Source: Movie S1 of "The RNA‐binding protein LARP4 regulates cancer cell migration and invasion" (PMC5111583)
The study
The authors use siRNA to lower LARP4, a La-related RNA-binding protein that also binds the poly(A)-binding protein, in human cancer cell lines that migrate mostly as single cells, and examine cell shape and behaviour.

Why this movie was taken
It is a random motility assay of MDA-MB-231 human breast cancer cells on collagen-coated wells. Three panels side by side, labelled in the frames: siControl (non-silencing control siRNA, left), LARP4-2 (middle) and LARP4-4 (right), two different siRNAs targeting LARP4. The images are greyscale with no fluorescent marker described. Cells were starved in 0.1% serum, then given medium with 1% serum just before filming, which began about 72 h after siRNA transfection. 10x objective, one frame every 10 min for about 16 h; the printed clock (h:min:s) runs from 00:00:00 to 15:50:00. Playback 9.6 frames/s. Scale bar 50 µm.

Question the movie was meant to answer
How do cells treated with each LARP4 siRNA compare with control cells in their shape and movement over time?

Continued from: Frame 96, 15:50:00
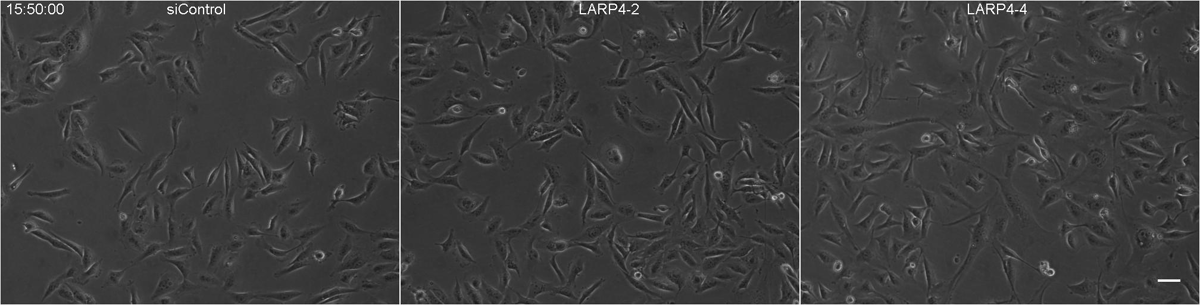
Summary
MDA-MB-231 cells crawl by extending actin-driven protrusions, gripping collagen through integrins, and using actomyosin tension to pull the body and release the rear. LARP4 binds poly(A) RNA and poly(A)-binding protein and protects mRNA tails (PMC7413741), so it may act indirectly; it also binds the actin cross-linker filamin A (PMC10164935). With filming about 72 h after transfection, LARP4-4 cells already include very long and very broad forms at 00:00. Some keep their span throughout, but one of the longest draws in its tip by about 90 µm by 03:10, and a very thin one releases its far end and halves in length by 05:50. LARP4-2 cells look intermediate.

The machinery remains active under both siRNAs. Rounded cells respread by 00:50–01:50, and LARP4-4 cells break contacts and retract by 03:20–04:30. A LARP4-2 cell loses a strained attachment and recoils around 08:40, then cleaves at 10:20. Rounded cells cleave in all three conditions: controls at 05:50–06:00 and 07:00, LARP4-2 cells at 03:50, 10:50 and 11:50 as well, and LARP4-4 cells at 09:50 and 14:20. A LARP4-4 cell that rounds at 05:20–05:40 re-elongates by 07:00 without dividing. Some spheres bleb or fragment, probably dying, including a LARP4-4 sphere at 15:20–15:30. By 15:50 all three populations have rearranged, although most cells moved little within each hour.

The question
The movie answers partly for shape and not clearly for movement. LARP4-4 contains more extremely elongated cells than control, with some broad, flat ones; this is clearest at 00:00 and 03:10 and remains in a subset at 15:50. LARP4-2 shows a weaker, less certain shift. Control cells are mostly shorter spindles but also form long processes. Rough tracking of textured patches over two-hour windows gives median net movement of about 3.8 µm per hour in control, 3.8 in LARP4-2 and 4.5 in LARP4-4, with the fastest tenth above about 9, 9 and 12. This hints at more movement under LARP4-4 but cannot establish it: patches are not whole cells, and each condition has one field. Fields also change faster after the first two hours in all three conditions, so that rise is not knockdown-specific and could follow the serum change. Knockdown fields start more crowded, and knockdown levels are not shown. Ranking motility requires tracking many density-matched cells, with shape measured in replicate experiments.

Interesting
1. A long-tailed LARP4-4 cell moves its body about 40 µm one way (09:50–13:10), then about 35 µm back by 15:50, when its straight process thins away and leaves a stub. This suggests a tug-of-war between anchors in which one rear finally tears. I am fairly sure of the movement, but not that knockdown causes it. Paxillin and myosin light-chain imaging, with ROCK inhibition and siRNA-resistant LARP4 rescue, would test this.

2. Time spent round before cleavage varies widely: about 50 min and more than three hours in two control cells, roughly one to nearly three hours in LARP4-2 cells, and about an hour and a half in a LARP4-4 cell. One LARP4-2 sphere stays round from about 03:30 to the end. Slow mitosis is therefore not specific to knockdown here, and confidence in any treatment effect is low. Imaging H2B and a viability dye would separate arrest, detachment and death, and show whether frequency differs by treatment.

3. Very large, flat or granular cells occur in several panels, including a granular control cell or cluster persisting from 03:10 to 15:50. They could be polyploid, senescent or vacuolated; I am confident of their presence, not their identity. DNA content, senescence markers and lysosomal staining would distinguish these.

